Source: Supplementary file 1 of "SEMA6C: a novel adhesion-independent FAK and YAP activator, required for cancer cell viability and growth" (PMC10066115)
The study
The authors lower or raise Sema6C levels in several human carcinoma cell lines (pancreatic, colorectal, ovarian, breast) and test effects on growth, shape, survival, motility and intracellular signalling.

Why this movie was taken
It appears to belong to the time-lapse assay of spontaneous motility, in which control and Sema6C-overexpressing cells are compared. The file is not labelled: it is one of two movies, and it is unsure which condition it shows (the file order suggests control). The cell line is also not stated for it; pancreatic BxPC-3 is likely. Cells were seeded on a chamber slide and labelled with CellTracker Green CMFDA, a dye that fills living cells (green). Single panel, confocal microscope, 20x objective, one image about every 3 min 9 s; the methods give a 4 h acquisition. The printed clock is in hours:minutes and reads 00:00 to 01:28 in the usable frames. The length of the white scale bar is not given.

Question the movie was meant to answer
How much, and in what way, do these cells move and change shape over time when left undisturbed in culture?

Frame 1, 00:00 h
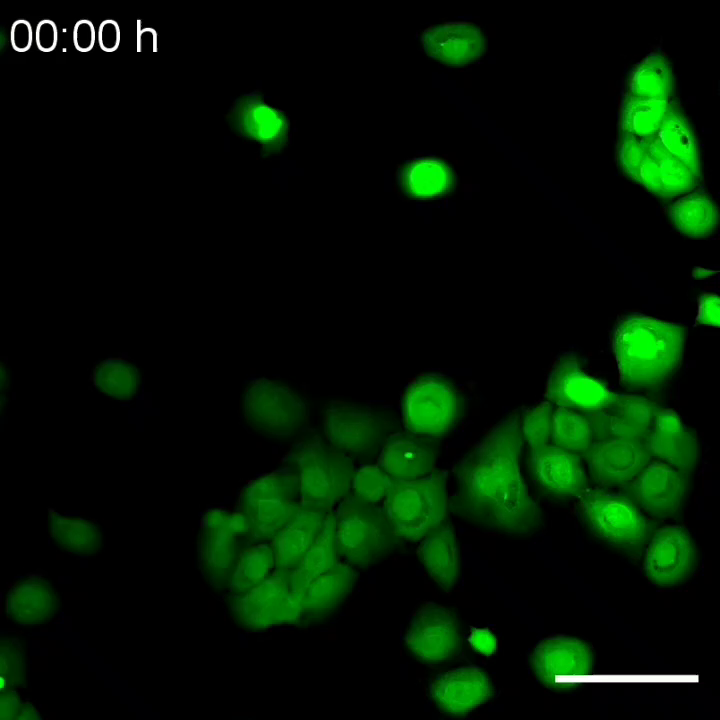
These are human carcinoma cells, probably pancreatic BxPC-3, attached to a chamber slide and left to move without a wound or a gradient. In epithelial cancer cells generally, actin polymerisation pushes the leading edge out, integrin adhesions grip the substrate, myosin pulls in the rear, and cadherin junctions hold neighbours together. Sema6C, a transmembrane semaphorin, could tune this balance through plexin partners or its own cytoplasmic tail. The movie probes baseline motility, but whether these cells are control or overexpressing is unknown. CellTracker is trapped after esterases cleave it and it reacts with thiols such as glutathione, so it reports intact, metabolically competent cells at labelling, not Sema6C.

The population is still largely epithelial: many cells pack into islands with closely fitted borders, while others sit alone, mostly oval and without an obvious front. One large triangular cell has spread across the gap between the two big islands, and a few solitary cells taper to a point, hinting at polarity. A few compact cells are very bright, probably because they are thicker or took up more dye; rounding for mitosis or poor attachment is possible. One small, spiky cell may be shrinking and dying. A single frame cannot show who is moving.

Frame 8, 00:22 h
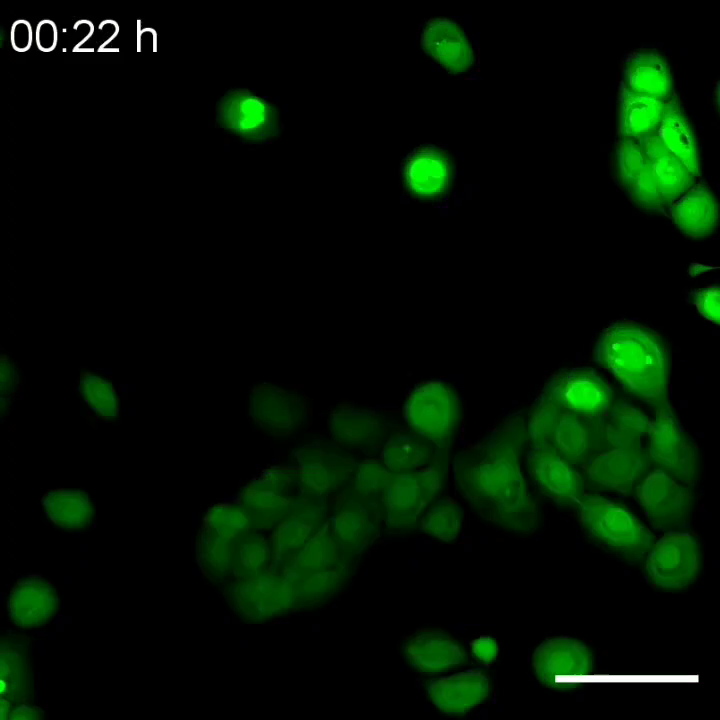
Over these 22 minutes the cells mostly remodel their outlines rather than travel. Single and edge cells change shape most, while cells inside the islands keep their neighbours, probably because junctions restrain them. The tapered cell below the left island pulls in its point by 00:11 and is rounded against the island by 00:22, which fits actomyosin contraction after its distal adhesions released. The big cell above the right island goes from polygonal to elongated to teardrop, its narrow end now touching an edge cell. That could be a new contact or a trailing tail. The round cell atop the left island sends a process down the island's margin.

Solitary cells reorient or shift by about half a cell length or less, with no shared direction, as expected without a gradient. The small spiky cell has become smooth and round without fragmenting, so its death is less certain than I suggested. The dimming is uneven: the left island loses about a third of its signal while several isolated cells hold or gain theirs, so a focus tilt is likelier than bleaching or dye loss through dying cells.

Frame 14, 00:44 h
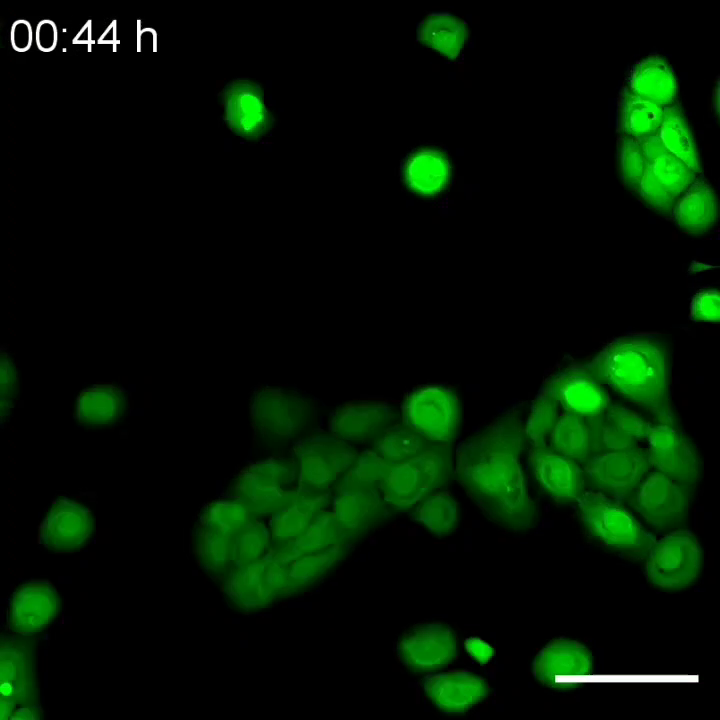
The cells keep cycling between extension and contraction, which changes their shape far more than their position. The small cell below the left island shows this best: rounded at 00:22, it stretches to a point by 00:33 and is round again at 00:44. Its earlier retraction was therefore one stroke of a repeating cycle, probably Rac-driven protrusion alternating with Rho–myosin contraction, with adhesions too short-lived to yield net travel. A ruffled protrusion from the top edge of the right island likewise appears by 00:33 and has largely withdrawn by 00:44.

The teardrop cell above that island settles toward it and broadens along its border, so its narrow end was more likely a growing contact than a trailing tail. Cadherin adhesion could stabilise this spreading. The left island keeps its cells together while its lower margin straightens, suggesting shared tension, perhaps along a marginal actin cable.

The spindle-shaped solitary cell rounds up, and its neighbour shifts by under half a cell length. Part of the earlier dimming has reversed, favouring focus change over bleaching.

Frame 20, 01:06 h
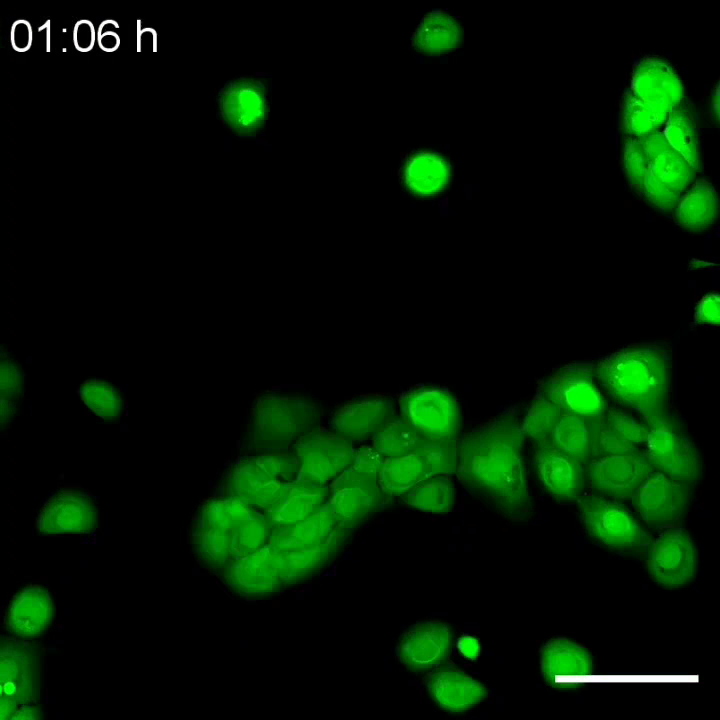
The cell below the left island widens the contact it already has with the island's edge instead of starting another extension stroke. Round at 00:44, it is square-sided by 00:55 and by 01:06 lies flattened against its neighbours along a border nearly half as long again. Cadherin adhesion probably holds this contact. My idea of a repeating cycle therefore covers only its earlier behaviour, and this contact may also prove temporary.

The lower end of that island draws in by about a quarter of a cell length and interior cells move the same way without exchanging neighbours, consistent with shared contraction. Its brighter interior and crisper borders could mean thicker cells, but a focus shift explains them as well.

In the upper-right cluster, the top cell has rounded into a large bright body by 00:55. By 01:06 part of this body bulges across the former border onto the cell below. Sliding over a neighbour, rounding for mitosis or the start of fragmentation are all possible; the saturated signal hides the interior.

Solitary cells still reshape almost on the spot: the topmost retracts its point by 00:55, while one beside the left island tapers, then becomes a flat-based dome. The small bright cell compacts further but stays intact, so contraction or weak attachment remains as plausible as early death.

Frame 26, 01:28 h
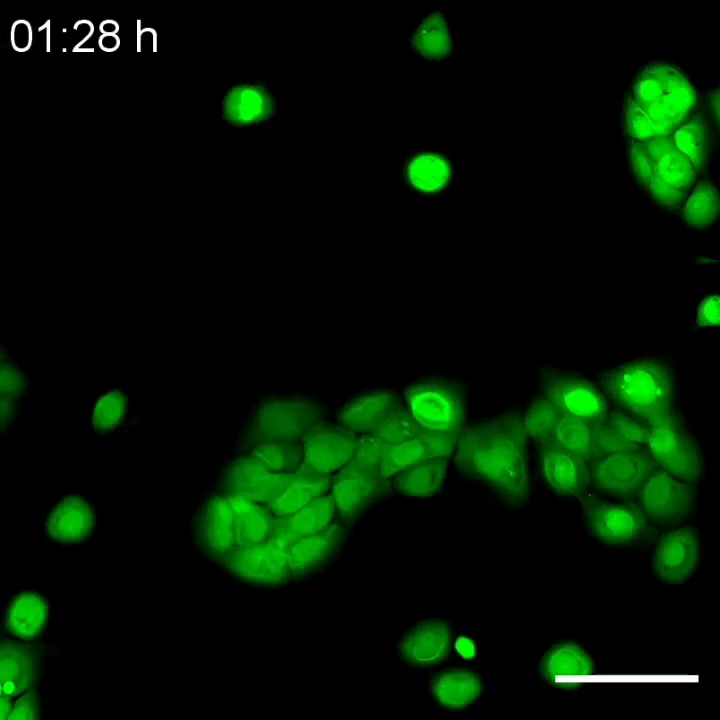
Edge cells put out new protrusions while others retract, so the islands change their margins with little net travel. By 01:17 the cell atop the left island has a faint ruffle beyond its border, and a thin process rises from the right island. By 01:28 each has given way to a pale, angular fringe, probably Rac-driven lamellipodia that have not yet gained durable adhesions.

The cell flattened below the left island reshapes but lengthens its shared border, supporting a stable junction. Elsewhere contacts weaken: on the right island's lower edge, a cell rounds up and remains linked above by a narrow neck, and the touching pair below separates as one draws in its point. Myosin tension probably exceeds adhesion there.

The most striking change is in the upper-right cluster. The bright bodies of its two top cells run together by 01:17, then by 01:28 several rounded bright bodies lie beneath one smooth outline, with the second cell pushed to the side. One cell sliding over or engulfing another, division, or fragmentation of a dying cell could all look like this, and a cytoplasmic dye cannot choose between them. The topmost solitary cell regrows a point, and the small oval one swings its long axis by more than 80 degrees, so polarity remains short-lived. The small bright cell stays intact.

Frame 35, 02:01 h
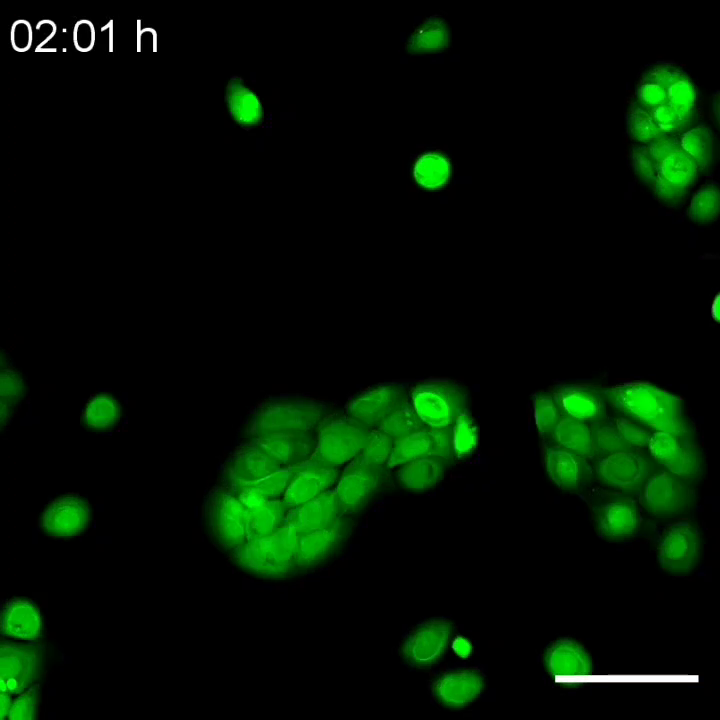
The triangular cell disappears from the gap between the islands at 02:01, but the images do not show that it collapsed. At 01:50 its body still spans the gap, with only the lower corner shortened. At 02:01 its place is black, and a small, very bright, ragged body sits against the left island. The gap then holds only about a third of its earlier CellTracker signal, so simple packing of the same dye into a smaller body is not supported, although saturation hides part of it. The right island is cut off here along a straight border with no soft halo, and its upper border is already cut straight at 01:50, yet the cells just inside barely shift, so there is no sign of recoil. Adhesion failure or death remains possible, but missing image content would explain the straight borders better.

Nearly all isolated cells look smaller at 01:39, and some regain size by 01:50. A change this synchronous fits a focus shift better than contraction. The left island's inward movement slows.

The upper-right cluster now keeps three distinct bright bodies within its upper outline. Solitary cells still reshape in place: the small oval one rounds up, while the bright upper-left one tapers upward.

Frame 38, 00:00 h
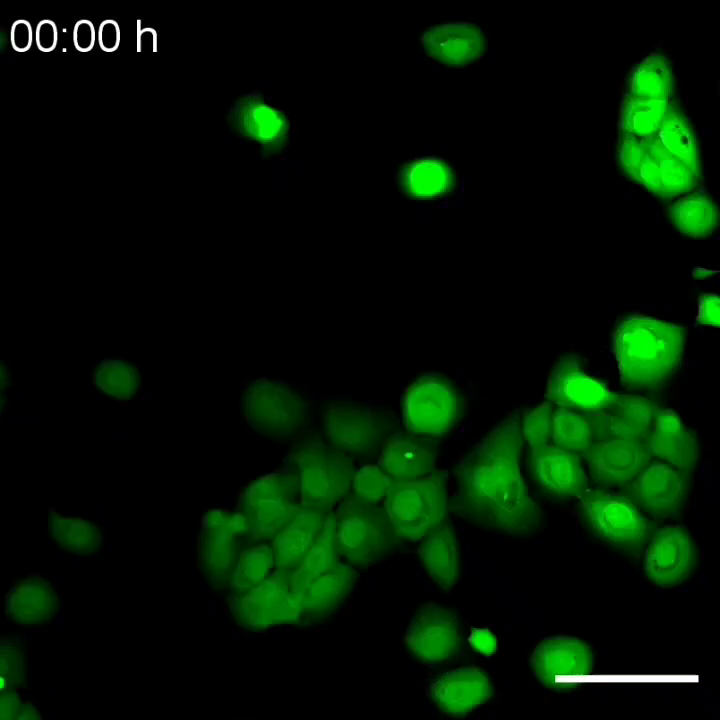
The cells have not re-spread: the recording ends at 02:01, with no change in its last frames, and the clock restarts at 00:00. The restart is not recovery, but it lets us compare beginning and end.

Over two hours, the left island compacts from a loose, lobed sheet into a smooth-edged mass. Its lower end draws upward by about a cell length, and some cells toward its right end move just as far, while its upper edge and most of the right island shift far less, ruling out simple stage drift. The tapered cell below the left island is carried along and more than doubles the border it shares with it. The large cell above the right island shifts by most of a cell length toward that island, so "little net travel" understates these inward movements. Junctional adhesion with shared actomyosin tension probably drives the compaction.

Most solitary cells finish smaller and move less than a cell length. Much of the shrinkage comes in one synchronous step around 01:39, so a focus change explains it at least as well as contraction. Because the condition is unknown, none of this can be assigned to Sema6C.

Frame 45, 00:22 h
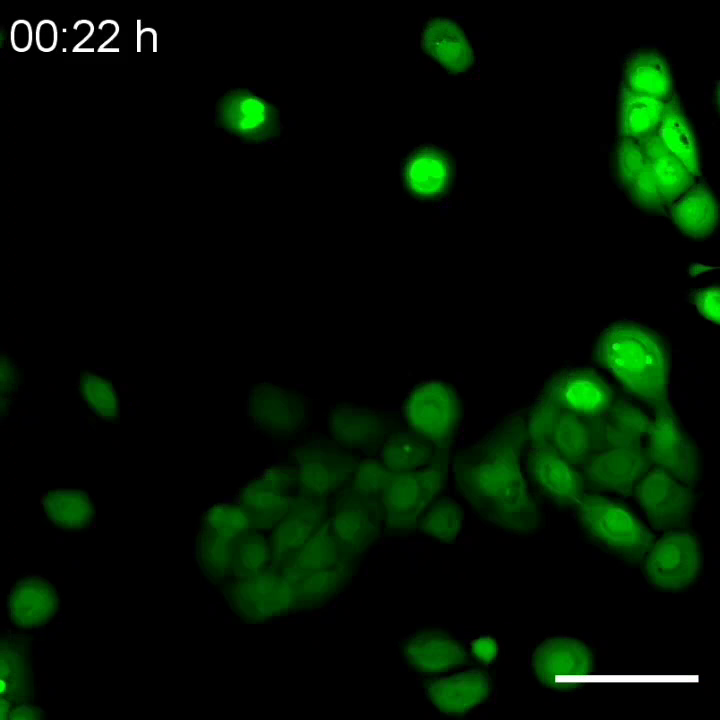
The same first 22 minutes play again, so these movements are not new behaviour and add no independent evidence, but they show how contacts are made and kept. The large cell above the right island lengthens by 00:11, then reaches an edge cell with its narrow end. The tapered cell below the left island, already touching the island by its upper end, pulls in its point without losing that contact. A contact can therefore be built by extension and survive contraction.

The triangular cell hardly changes its overall shape, but its leftward tip touches the left island at 00:11 and is separated again by 00:22. Dark clefts separate most of its other sides from both islands, leaving only narrow possible contacts, so substrate adhesions probably hold it spread.

The bright cell atop the right island draws in its pointed, pale extension and rounds, probably by myosin contraction. Solitary cells mostly reorient or reshape, again without shared direction.

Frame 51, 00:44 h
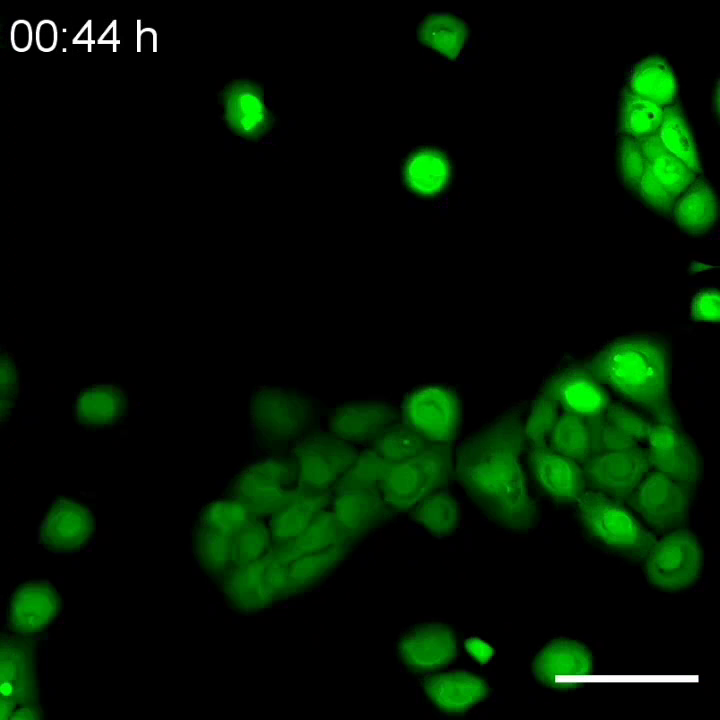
The replay repeats 00:22–00:44, so it adds no independent evidence, but it shows the triangular cell regaining contact with the left island. Its leftward tip and the facing margin close most of the gap between them by 00:44, while a dark cleft persists along much of its right side. New adhesion on the left is a possible cause, since either margin could have spread.

At the top of the right island, a ruffle appears by 00:33 and largely withdraws by 00:44, as the large neighbouring cell broadens toward the same edge. Contact may damp Rac-driven protrusion there, although spontaneous retraction fits equally well.

In the upper-right cluster, the top cell rounds up as its bright central body widens, and a dark, dye-excluding spot appears in the cell below it by 00:44. Rounding could be early mitosis or loss of attachment; the spot is probably a vacuole.

A narrow bridge already links two cells on the right island's lower-left margin at 00:22 and survives their reshaping, so a small contact can last. The small bright cell goes from round to angular without fragmenting, which favours active shape change over advanced death.

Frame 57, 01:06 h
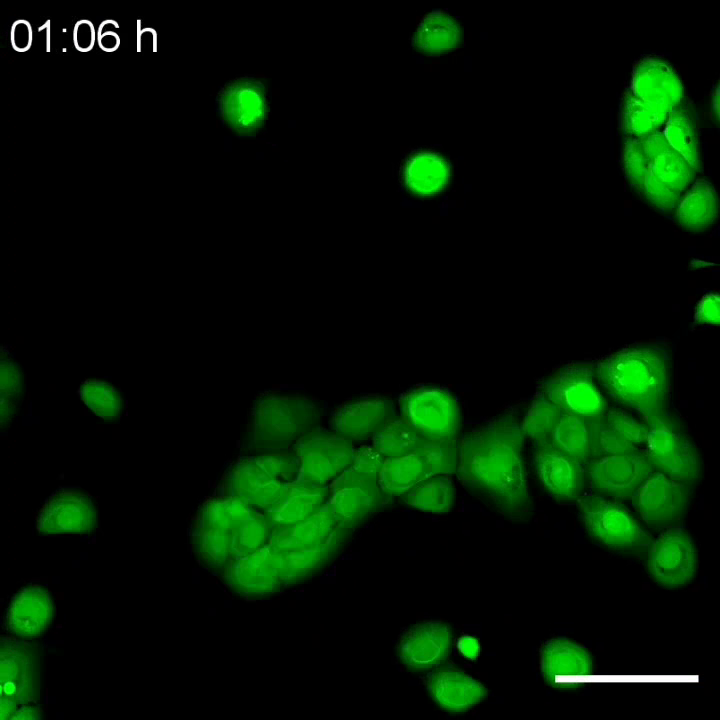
The replay returns to 00:44–01:06, so it adds no independent evidence, but it shows how the left island shortens from within. The lower end draws in by about a quarter of a cell length and interior cells move the same way by a similar amount, while the right island barely shifts, as expected if myosin tension is shared across junctions. A slit between two cells near the lower end is open at 00:55 and fainter by 01:06, but the focus sharpens too, so sealing is uncertain. Tightening is uneven: a small interior cell gains bright puncta while dark gaps open around it, perhaps through vesicle accumulation, apical constriction or early extrusion.

The top two cells of the upper-right cluster run together during this interval. The upper one's rounded bright body meets the lower one's by 00:55, and by 01:06 a lobe lies across their former border. One cell climbing onto the other is a simple explanation, but fusion, division or fragmentation is possible.

The square sides of the cell below the left island at 00:55 and the nearby dome's flat base may partly be video blocking, so they are weak evidence of tension, but that cell's wider contact still stands.

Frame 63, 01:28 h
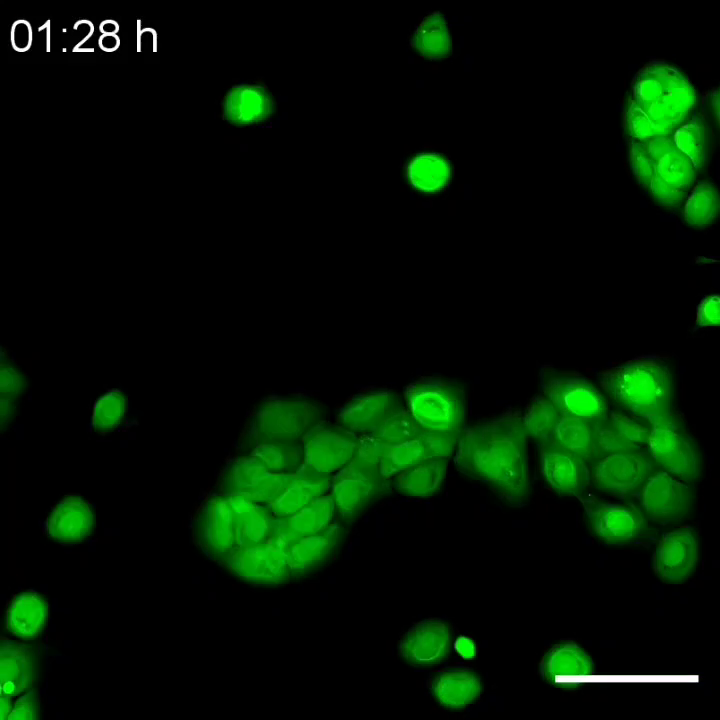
The replay of 01:06–01:28 adds no independent evidence, but it shows the triangular cell's contact with the left island narrowing. By 01:17 the broad apparent contact has shrunk toward a leftward tip, and the cleft below it widens by 01:28, while the cell's lower corner shortens slightly. The straight border at 01:06 may be video blocking, so the earlier contact may have looked broader than it was. The cell's body also moves upward with the right end of the left island, which suggests that it is pulled by this contact.

Inside the left island, the notch near its upper-left side fills with pale cytoplasm and the lower end keeps drawing in, while dark gaps show between cells near the lower margin at 01:17. Shared tension may close some borders as it strains others. The punctate interior cell now lies flush with its neighbours, so early extrusion looks less likely.

On the right island's lower edge, the elongated cell holds its shape at 01:17, then rounds by 01:28, opening a gap from the lowest cell while its upper neck survives. Myosin contraction probably broke the weaker contact first.

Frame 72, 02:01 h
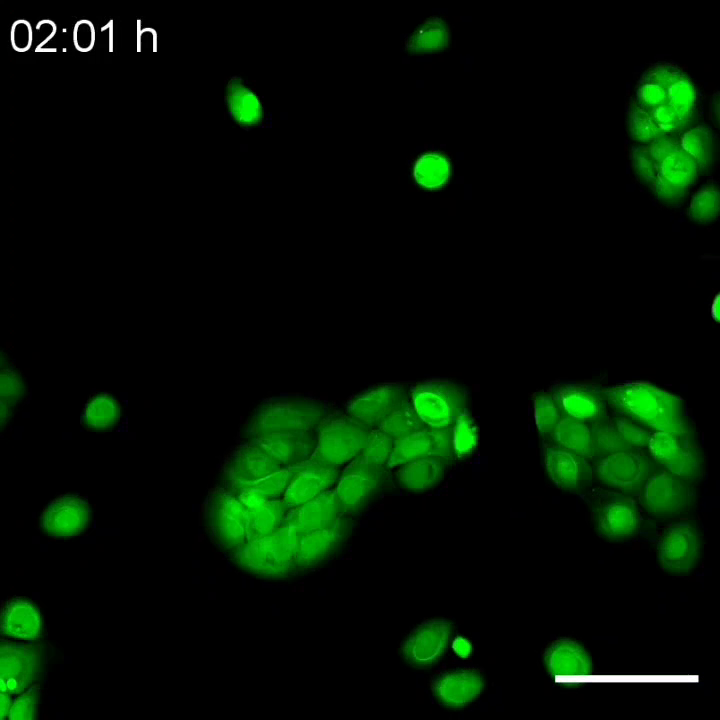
The replay of 01:28–02:01 adds no independent evidence, and it gives no sequence for the triangular cell's disappearance. At 01:39 and 01:50 its body still spans the gap, with the lower corner shortening and its upper contact with the left island kept. By 02:01 only a small bright body is left, and no intermediate is recorded in the 11 minutes between images. Sudden detachment or death cannot be excluded. However, the ruler-straight borders of the right island lack the soft halo of other cell margins, the upper one is already clipped at 01:50, and the cells behind them stay in place, so loss of image content must be considered first.

Slower changes look sounder. The left island's lower end keeps drawing in slightly, and the neck that ties the rounded cell to the right island fades. Contractile tension could drive both, although cells across the field also look smaller at 01:39, as after a focus shift.

In the upper-right cluster, the three bright bodies hold their places without further splitting, which weighs against rapid fragmentation. The solitary round cell stays undivided.

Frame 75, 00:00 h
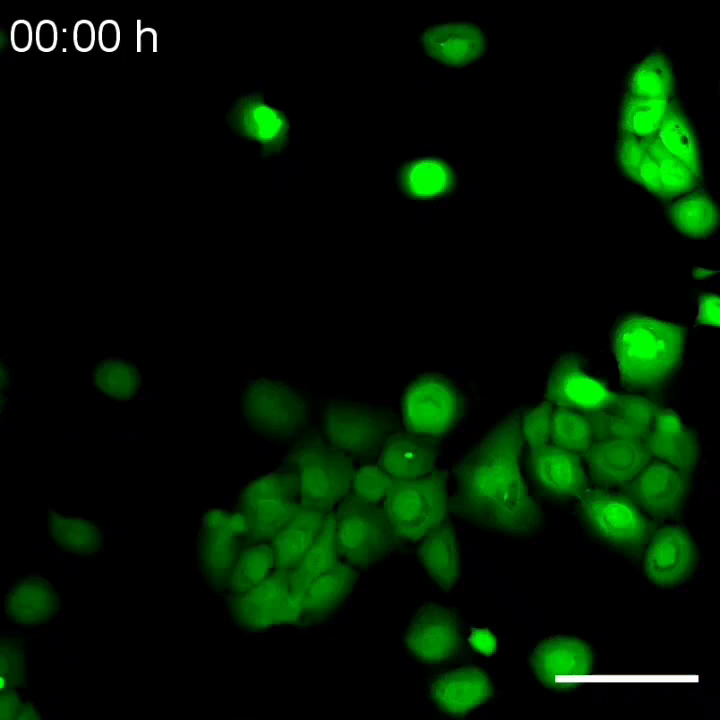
The second restart returns the cells to their starting arrangement, so their re-spreading is not recovery; the culture did not visibly change at the end of the recording.

Start and end compared again show that the left island also gains cells from above. A pale oval cell, set apart from its upper-left margin at 00:00, appears to lie flattened against it by 02:01, and the round cell on top is nested into the border. The upper edge barely moves while the lower end draws in, so the island shortens rather than travels. Cadherin contacts probably hold these neighbours as actomyosin tension tightens the group. Its stronger CellTracker signal at the end fits thicker cells, or a focus shift, and argues against bleaching as the main change.

Solitary cells differ in how they end: the tapered one left of that island finishes as a fuller oval, while the topmost loses more than half its apparent area, most of it gradually. Such differences are unlikely to be focus alone.

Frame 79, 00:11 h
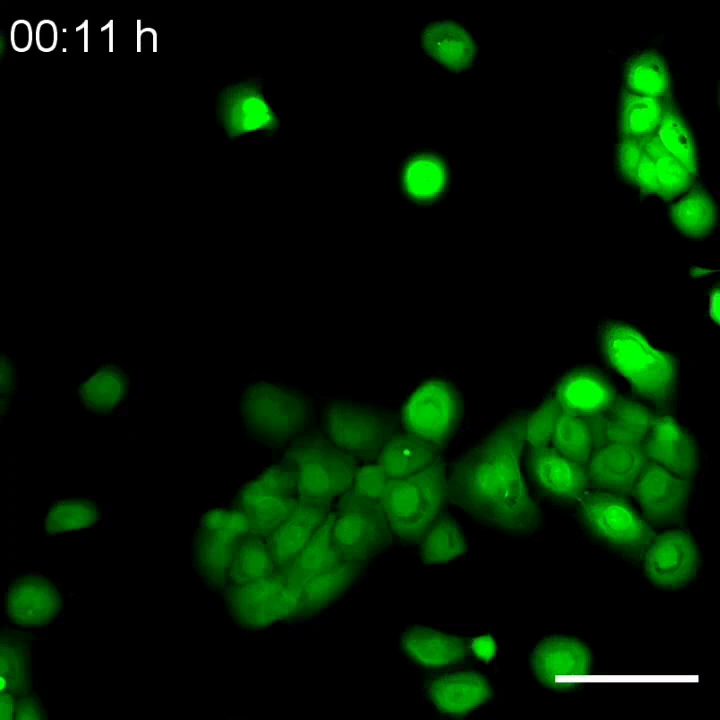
The third pass repeats the same first 11 minutes, so it adds no independent evidence, but it shows that at least one solitary cell does briefly crawl. The upper-left cell keeps a pale, thin sheet on its left while its bright body shifts up and left by about a third of a cell length and its lower extension shrinks to a short tail. This fits a Rac-driven lamellipodium in front with myosin retraction behind, so my first description of solitary cells as simply reshaping was too broad.

Its bright neighbour instead withdraws its pale flanks and becomes nearly spherical, probably by cortical contraction; entry into mitosis is possible but unproven. Near the small bright cell, a rounded cell stretches a tapered end almost to it.

The left island spreads slightly and smooths its lower-right margin, so its later compaction follows a brief, modest expansion.

